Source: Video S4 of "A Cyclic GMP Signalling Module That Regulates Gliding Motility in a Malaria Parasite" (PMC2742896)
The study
The authors use gene deletions and an inhibitor in the rodent malaria parasite Plasmodium berghei to ask how cyclic GMP signalling acts in the ookinete, the motile stage that forms in the mosquito blood meal. Ookinetes are cultured in vitro, mixed with an equal volume of Matrigel on ice, sealed under a cover slip and filmed after the gel sets at room temperature.

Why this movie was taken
It is one of three example movies of the pdeδ mutant, which lacks phosphodiesterase δ, a cyclic nucleotide degrading enzyme. The three show cells the authors class by shape as normal, stumpy or round; this is the stumpy example. Single panel, differential interference contrast, 63x objective, greyscale, no fluorescent marker. The methods give one frame every 5 s for 10 min; the printed clock runs from 00:00:00 to 00:09:54 (read as h:min:s). Scale bar 10 µm. Several objects are in view and no label says which is the ookinete of interest.

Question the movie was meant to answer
Does a mutant ookinete of this shape class move in the gel over about ten minutes, and if so, in what way?

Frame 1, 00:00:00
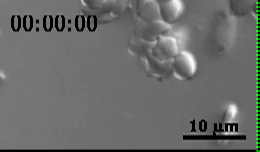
The system is a *Plasmodium berghei* ookinete, the zygote-derived stage that must glide out of the mosquito's blood meal and cross the midgut wall. In ookinetes generally, apical micronemes secrete adhesins such as CTRP, and a myosin motor anchored to the inner membrane complex pulls actin-linked adhesins rearward, driving the cell forward. The same membrane complex and the microtubules beneath it maintain the slender, curved shape, usually about 10 µm long. Cyclic GMP acts through the kinase PKG to support gliding, and guanylate cyclase and phosphodiesterases set its level. Without PDEδ, cGMP probably stays too high; the film asks whether a misshapen cell can still move when the gel gives it something to grip.

At time zero, no cell in focus has the full crescent form. A clump of crowded, deformed cells, probably blood cells and debris carried over from culture, borders a smooth oval cell roughly 3.5 by 4.5 µm. A short, elongated body about 6 µm long, partly hidden by the scale bar, and a larger, out-of-focus elongated cell near the clump are both possible stumpy ookinetes, but shape alone cannot settle which. One frame cannot show gliding; sustained, self-directed displacement relative to the clump would.

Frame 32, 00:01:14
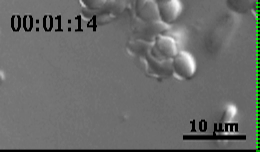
The larger elongated cell beside the clump is turning on its own, which makes it the stronger candidate for the stumpy ookinete. Over 74 s its long axis swings by about 20°, from nearly upright to clearly oblique, mostly within the first 55 s. The lower end shifts about 1.3 µm toward the clump and the upper end a similar distance away from it, so the cell turns about its middle and its centre hardly travels. The clump and the short body by the scale bar barely shift, so stage drift or flow of the whole gel cannot explain it.

The cell also becomes fainter, and the dark granules inside it, probably hemozoin pigment, blur, suggesting that it is tilting or changing depth. Ookinetes in Matrigel are known to advance along a helical path, and rotation on the spot has also been described as one of their motility patterns (PMC4286792), so the actin-myosin motor may already be working here. Local yielding of the gel would look similar. Forward gliding is not yet shown. The short body shows no sign of movement.

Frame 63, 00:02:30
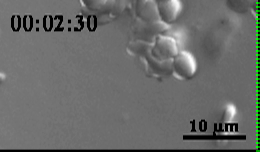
The larger elongated cell holds its place beside the clump until about 02:05, so the earlier swing has not developed into sustained gliding. After that its lower end slips forward by roughly 0.7 µm, and the rear rim follows by about the same, while the long axis relaxes by less than 10° toward upright. This is a barely resolved creep, at well under 2 µm/min, but because both ends share it, it is the first hint of travel rather than turning. Its outline becomes broader and fainter, and a dark granule near its upper end becomes more distinct. A slow roll or tilt would explain this, but so would a small change in depth, and the blur hides which one it is.

The clump's cells, including the compact cell at its centre and the smooth oval cell, keep their shapes and places, so nothing there competes as the motile cell. If the motor of the elongated cell is active, it is probably gripping the gel poorly or only beginning to engage; passive settling remains possible. The short body by the scale bar stays put.

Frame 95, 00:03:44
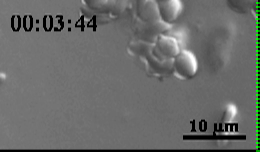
The larger elongated cell has begun to creep forward as a whole, which makes it the best candidate for the stumpy ookinete. Over these 74 s its blurred lower end advances about 1.7 µm, drawing almost level with the lower edge of the neighbouring oval cell, and its rear follows by about 1.5 µm. The motion is gradual throughout the interval. The long axis also swings back toward upright by a little under 10°, mostly after about 03:20, partly reversing the first turn. The short body does not move, so the gel as a whole is not carrying the cell.

Slow advance with a turn one way and then back fits an ookinete rolling on a helical path, with its motor pulling on adhesins gripping the gel. The upper granule has blurred and the far edge has become more defined, which suggests the cell is also tilting or changing depth. Some of the apparent advance could therefore be tilt, although tilt alone would not carry both ends the same way. About 1.5 µm/min is slow compared with the roughly 6 µm/min reported for wild-type ookinetes (PMC4286792). The oval cell and the clump's central cell shift about 0.3 µm toward the approaching cell, perhaps because its traction is straining the gel between them.

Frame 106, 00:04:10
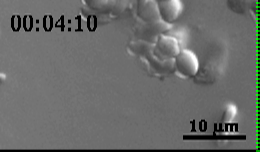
The larger elongated cell is now clearly travelling, so this mutant ookinete, stumpy or not, appears to have a working gliding motor. Over 26 s its leading end and the blurred body behind it both advance about 2.5 µm in the same direction, down past the oval cell, and by 04:10 the tip overlaps that cell's edge. A tilt or pivot would not carry both ends along together, and the clump and short body hold still, so passive rocking is now unlikely.

The advance speeds up within the interval, from the slow creep of the previous minute to about 5–7 µm/min after 03:50, and averages nearly 6 µm/min. That is close to rates reported for wild-type ookinetes (PMC4286792). The leading end sharpens, bringing its outline and granules into view while the rear stays blurred, so the cell is also advancing through depth, front first. The granules rearrange as it goes, probably because it rolls along a helical path, though refocusing could contribute. The oval cell shifts only about 0.2 µm, toward the ookinete's side and starting before visible contact, perhaps because traction strains the gel.

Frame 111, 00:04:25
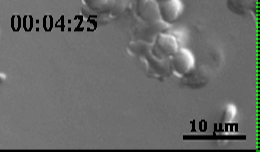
The ookinete keeps gliding, but it is now turning, its front sweeping around the oval cell toward the clump instead of continuing past it. The leading end advances about 0.6 µm downward in the first 5 s, then travels almost entirely sideways, shifting about 2 µm toward the clump over 15 s. The body behind follows less far, so the cell now lies as an arc.

A granule cluster and the far edge of the rear come into view while the tip blurs, as expected if the cell rolls and successive parts cross the focal plane. This strengthens the case for a helical path driven by the actin-myosin motor, although steering by the obstacle or bending could contribute.

The oval cell moves about 0.6 µm in the same direction, mostly in the last 5 s as the ookinete overlaps its lower edge, and the adjoining clump cells shift slightly. The short body stays still. The mutant is therefore probably pushing its neighbours, directly or through strained gel, so its motor still transmits useful force.

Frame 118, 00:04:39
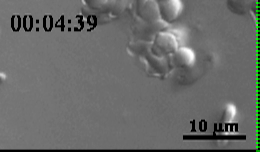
The ookinete continues to glide around the oval cell, and its whole body follows the curved path. The blurred front moves about 1.5 µm further beneath the clump in 14 s. The rear granules and outer edge follow by about 1 µm, so this is travel along an arc rather than bending of the tip alone. At roughly 4–6 µm/min, contact with its neighbours has not stalled the motor.

The neighbours yield abruptly in the last 5 s. The oval cell's lower edge lifts about 0.6 µm and its profile becomes rounder, while the clump's central cell shifts about 0.4 µm the same way, yet the short body stays still. The ookinete is probably wedging against or under them, tipping or compressing the oval cell, although overlap may hide part of its outline.

The granules regroup and the tip stays blurred while the outer edge becomes traceable, compatible with continued helical rolling, but rotation cannot be separated from depth change here.

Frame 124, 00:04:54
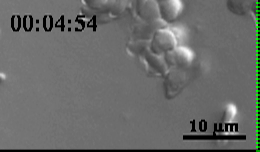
The ookinete is now steering out from under the clump: its front no longer curves toward those cells but points away into open gel. By 04:49 the blurred leading end has become a tapered wedge, about 1.5–2 µm farther out, and by 04:54 its outline is crisp. The blurred rear follows by about 2 µm, roughly 8 µm/min, so this is whole-cell travel, although the front's apparent gain includes rising or falling into focus.

The granule cluster near the front disappears between 04:44 and 04:49, and the curved outer edge straightens. A helical turn would bring both changes and redirect the front, but deflection off the clump could too. The visible body, about 7 by 4 µm, is short and broad, strengthening its identification as the stumpy cell.

The oval cell gives way as the ookinete passes beneath it: its profile, upright at first contact and rounded at 04:39, becomes flattened sideways by 04:54, so it has probably been tipped over. The clump's central cell is lifted by nearly 0.5 µm, while the short body stays still. The motor is probably pushing against these neighbours as it gains ground.

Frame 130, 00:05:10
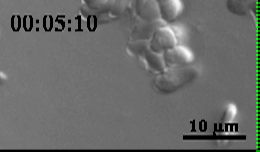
The ookinete is gliding along the clump's lower border, so the earlier reading that it was steering out into open gel described only a brief swing. Its front sweeps about 1.8 µm sideways in 15 s, in progressively larger steps, while the blurred rear follows by about 1 µm. The whole cell is therefore travelling, at roughly 4–7 µm/min, as its long axis swings about 25° to lie across the base of the clump.

The tapered front becomes broad and rounded by 05:05, and the rear gains definition. Because the pellicle keeps ookinetes fairly stiff, the cell is probably rolling to present another face and levelling into the focal plane, rather than remodelling. Repeated changes in heading fit a helical path, though the clump could also be guiding it. At about 7–8 by 4 µm, the exposed body still looks stumpy.

The oval cell and the clump's lower and central cells shift up to about 0.4 µm away while the short body stays put, so the mutant's motor probably still pushes its neighbours.

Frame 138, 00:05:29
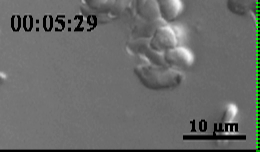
The stumpy ookinete glides on along the underside of the clump, front and rear travelling together. In 19 s the front advances about 3 µm and the rear about 2.5 µm, roughly 8–9 µm/min, so its motor is clearly not weak at this moment. Its long axis swings about 30°, bringing the front up toward the clump as the rear drops.

The rear, blurred until now, comes into focus and most of the outline is crisp by 05:29: a blunt, curved body about 8 by 3.5 µm with its concave face against the clump. The cell has levelled into the focal plane, which gives the best support yet for the stumpy identification. Granules near the front shift and fade while a dark one appears at the rear, as rolling on a helical path would produce, though refocusing contributes.

The clump's lowest cell loses its pointed tip in the last 5 s, apparently pushed back or partly overlapped by about 1 µm. The oval cell barely moves, suggesting the pushing has passed to the cell nearer the front.

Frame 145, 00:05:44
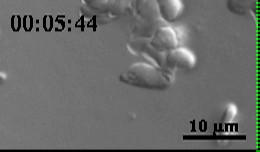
The stumpy ookinete is rolling as it glides, and its front is now pulling free of the clump into open gel. The face toward the clump, concave at 05:29, has become a convex bulge by 05:44, while the outer edge flattens. The change begins at the front by 05:34 and continues through the interval. Rotation of a stiff, curved cell about its long axis explains this better than remodelling, and gives the clearest support so far for helical gliding, although bending is not excluded.

The front travels about 2.5 µm, fastest in the first 5 s, and the rear follows by about 1.5 µm. The motor therefore remains effective. Granules reappear near the tip and the dark rear one resolves into several; slight refocusing may contribute, but would not reverse the curvature.

The clump's lowest cell is uncovered rather than missing its tip, so overlap explains much of the earlier loss. The oval cell slides about 0.4 µm, and the central cell about 0.2 µm, back toward where they lay before they were pushed, perhaps rebounding as the ookinete clears them or drawn by its rear. Fine ridges appear where that rear meets the clump, perhaps strained contacts or gel.

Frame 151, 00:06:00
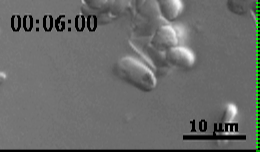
The stumpy ookinete pulls its rear out of the clump and glides into open gel, so contact with those cells was not what kept it moving. Its body travels nearly 2 µm in 15 s, roughly 7 µm/min, in fairly even steps. Its long axis swings about 20°, with the front heading up beside the clump and the rear sliding out below.

The front fades from 05:49 and its granules blur, while a dark granule cluster sharpens near the blunt rear. The cell is probably tilting front-first out of the focal plane while rolling, continuing the helical path, although a slight focus change may contribute. At about 7.5 by 3.5 µm, it has kept its short, broad shape.

As the rear leaves, the clump's scalloped border straightens into a taut-looking edge, and the fine ridges disappear. That fits release of contacts or strained gel, but some ridges may simply have been the rear's own granules overlapping the clump.

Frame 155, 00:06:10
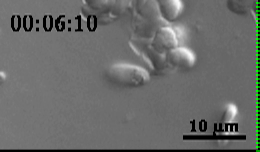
The stumpy ookinete is now gliding away from the clump into open gel, so its motor is drawing traction from the gel itself. The front advances about 1.5 µm in the first 5 s and the rear follows by roughly 1 µm over the 10 s, about 6-8 µm/min for the whole body. The long axis swings back about 25°, turning the front away from the clump and reversing the previous turn, as alternating headings on a helical path would.

After 06:05 the front blurs and its apparent advance stalls while the rear keeps sliding, so the cell is probably diving or rising front-first out of focus rather than slowing. The rear's single dark patch opens into a group of granules lying farther from the tip, which fits rolling, although depth change contributes.

The clump's straight edge breaks into two offset segments and its lower end shifts about 0.4 µm toward the departing cell. It may be a slackening membrane fold or strained gel, which makes the earlier "taut" reading less secure.

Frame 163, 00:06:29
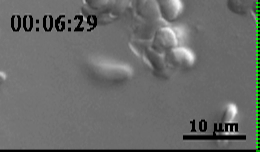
The stumpy ookinete keeps gliding with no cell touching it, so the gel alone now gives its adhesins enough grip for the motor. The rear slides about 2.7 µm in 19 s in fairly even 5-s steps, roughly 8–9 µm/min, with the blurred front keeping pace. This supports the view that the front had only left focus at 06:10, not slowed.

The blur spreads from front to rear: the rear granules soften by 06:19 and are gone by 06:29, while the clump stays sharp. The cell itself is therefore changing depth, front first, along a path running up or down through the gel. Its upper edge flattens from convex to slightly concave as the front turns a little toward the clump's side again, probably from rolling on the helical path, although blur makes the contour uncertain.

The clump's lower edge seems to follow the departing cell by a few tenths of a micrometre, then springs back after 06:19, as released elastic gel or a contact would.

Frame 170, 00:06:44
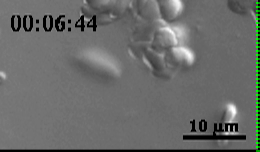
The stumpy ookinete is still rolling as it glides through open gel. The rear advances about 2 µm in 15 s, roughly 8 µm/min, more slowly in the first 5 s. Its edge facing the clump's side goes from slightly concave at 06:29, through straight at 06:39, to convex at 06:44, as its long axis swings about 15°. The same concave-to-convex change occurred between 05:29 and 05:44, so the cell has probably made about one full turn per minute. At this speed that would be a helix with a pitch of several micrometres, although the blur makes the contour, and therefore the estimate, uncertain.

The last crisp part of the rear softens while the clump stays in focus, so the whole cell is now leaving the focal plane, up or down. The motor therefore seems to drive a regular three-dimensional path despite the missing PDEδ. At the clump's border, the fold nearest the cell shortens and fades, perhaps as strained gel or membrane relaxes.

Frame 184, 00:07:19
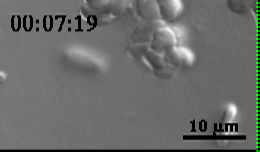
The stumpy ookinete nearly stalls in open gel, then glides again, so its movement is intermittent rather than steady. From 06:44 to 07:05 front and rear each move only about 0.5 µm or less. Both then advance about 2 µm in 14 s, close to the earlier 8 µm/min. With no visible neighbour touching the cell, the pause probably reflects weak or uncoordinated adhesin grip or a denser patch of gel, although movement in depth would also look like stalling. Pauses alone cannot be blamed on the missing PDEδ.

During the stall the bowed shape persists, with the rear hooked away from the clump's side, so the cell is hardly rolling either. As gliding resumes, its long axis flattens about 10°, and by 07:19 the bow begins to straighten. Rolling and advance pausing together fits a helical motor, but my estimate of one regular turn per minute no longer holds. Nor did the cell keep leaving focus: its bright edge becomes slightly better defined, as if it levelled.

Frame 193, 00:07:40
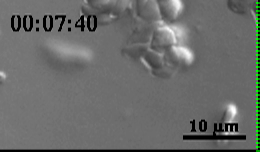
The stumpy ookinete has resumed coupled rolling and gliding, which suggests the earlier stall was a pause rather than motor failure. The rear advances about 2.3 µm in 21 s, roughly 7 µm/min, in even steps until 07:34 and fastest after that. The blurred front gains about 3 µm, partly because defocus spreads it.

The edge facing the clump's side goes from convex at 07:19, through nearly straight at 07:29, to concave by 07:40, as the long axis levels by about 15°. A similar concave face appeared at 05:29 and 06:29, so the cell again appears to turn roughly once a minute, delayed by the pause; blur keeps this tentative. The whole body fades while the clump stays sharp, so it is leaving focus.

The clump's pointed corner stretches about 0.8 µm toward the departing cell. Gliding traction should push gel backward, so this is more likely elastic recoil or an unseen adhesive trail; the clump's own rearrangement is also possible.

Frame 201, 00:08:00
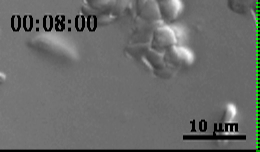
The stumpy ookinete keeps rolling while its advance slows in the visible plane, so the two are less tightly coupled than in the earlier stall. The rear moves about 1.5 µm in the first 10 s but only about 0.4 µm in the last 10 s. The edge facing the clump's side nevertheless goes from concave, through nearly straight, to convex by 08:00, as the axis swings back about 15°. This is the third such reversal, after those beginning near 05:29 and 06:29, which strengthens the case for helical gliding with a turn of roughly a minute, lengthened by the pause.

The front sharpens into a tapered tip at 08:00, so the cell did not simply keep leaving focus. It is probably tilting or climbing back front-first, and some of its motion may now be in depth rather than lost. A partial loss of grip remains possible.

The clump's pointed corner retracts about 0.5 µm, so its earlier stretch was largely reversible, as expected of elastic gel or a strained contact.

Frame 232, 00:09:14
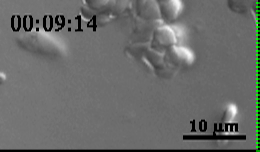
The stumpy ookinete slows almost to a halt in open gel, and this time it stays slow for over a minute. Front and rear advance together by only about 1.6–1.8 µm in 74 s. Roughly 1 µm of that comes before 08:24, and the front gains only a few tenths of a micrometre after 08:50.

Granules come into view behind the front by 08:24 and remain visible to 09:14, so rapid movement through depth cannot account for the lost speed; that weakens my suggestion at 08:00. The front broadens and the granules rearrange, which fits a slow partial roll or tilt, but the edge facing the clump's side stays convex. The expected reversal after about a minute therefore fails, and rolling has largely stalled with advance.

The motor or its adhesive grip is probably only intermittently engaged, though locally denser gel could also hold the cell. The clump barely changes, so drift is not masking movement. One cell cannot tie this pause to missing PDEδ.

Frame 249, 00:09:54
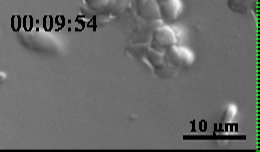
The stumpy ookinete stays nearly stalled to the end of the film, turning in place more than gliding. In 40 s its rear creeps forward only about 0.4 µm, while the long axis steepens by roughly 10° as the front swings up behind the clock. The lower edge, fairly straight at 09:14, bows outward by about 09:35, and the granules behind the front resolve into a distinct group. A slow partial roll or tilt would explain this. Specks in the gel also become clearer, so a slight focus change may account for some of the granules' sharpening.

The motor may therefore still be engaging weakly, without enough coordinated grip to move the cell forward; local gel resistance remains possible.

Over the whole film, this mutant cell moves from beside the clump until its rear lies about 9 µm from it. Lack of PDEδ and a stumpy shape therefore do not abolish gliding, which here is fast in bursts but intermittent. Whether such pauses exceed wild type needs many cells.

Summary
The ookinete glides by secreting adhesins that grip the gel while a myosin motor under its membrane pulls them rearward; in other work, cGMP acting through PKG supports this (PMC3942320). Without PDEδ, cGMP is probably too high, but this movie does not measure it. The likely stumpy cell, out of focus beside a clump, turns about its middle by roughly 20° in the first minute. It then creeps forward by about 2 µm between 02:05 and 03:44 before speeding up. It glides past the oval cell by 04:10, turns around it at 04:25, and pushes along the clump's underside until 05:44. It frees itself by 06:00 and crosses open gel at about 7–9 µm/min, so the gel alone gives enough traction. Its curved edge repeatedly reverses between concave and convex, as rolling on a helical path would produce. It pauses between 06:44 and 07:05, resumes, then slows after 08:00 and nearly stalls to 09:54. Its blunt body stays about 7–8 by 3.5–4 µm whenever the outline is clear. Net displacement in the visible plane is roughly 28 µm.

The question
Yes: this mutant ookinete moves by gliding, in fast, curving, apparently helical bursts separated by pauses. Drift is excluded because the short body and most of the clump stay in place while the cell passes from one side of the clump to the other (00:00, 04:25, 05:44, 06:44, 09:54). The sharp outline at 05:29–05:44 best supports the stumpy identification, which remains inferred because nothing is labelled; the cells in the study's wild-type and normal-shaped mutant movies measure about 10 µm from end to end. The movie answers clearly for whether this cell moves, but only partly for how: one focal plane hides travel in depth and blurs rolling. In the study's other examples, a wild-type cell covers about 44 µm in 8 min and a normal-shaped mutant about 50 µm in 10 min, while the round mutant cell only rotates in place. The stumpy cell thus falls between, which would fit shape limiting net travel more than loss of the motor. Single cells cannot show whether speed or pausing is truly altered; later work found faster average gliding without PDEδ (PMC3942320).

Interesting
1. *Rolling may be coupled to advance.* Curvature reverses after about 05:29, 06:29 and 07:40, and both rolling and travel nearly cease in the pauses. One turn per body length, about once a minute, is possible; wild-type helices have been measured at about 1.6 min and 13 µm per turn (PMC4286792), so a stumpy cell might make a tighter helix. Confidence is moderate. Test with fast z-stacks of a membrane-labelled ookinete, measuring pitch against cell shape in mutant and wild type.

2. *Gliding stops and starts without visible obstacles.* The pauses at 06:44 and after 08:00 could reflect fluctuating adhesin secretion or calcium, or patchy gel. The pauses are fairly certain, their cause unknown. Test with a calcium reporter and gel-embedded beads, comparing pause statistics with wild type and after PKG inhibition.

3. *The ookinete leaves its neighbours rearranged.* The oval cell is first drawn about 0.5 µm toward the approaching ookinete, then pushed back, and changes from upright to flattened between 04:39 and 04:54. It and the central cell remain displaced by 1–2 µm at 09:54, suggesting considerable pulling and pushing force. Contact is likely, but overlap hides it. Test with traction microscopy and labelled red cells, with an actin inhibitor as control.

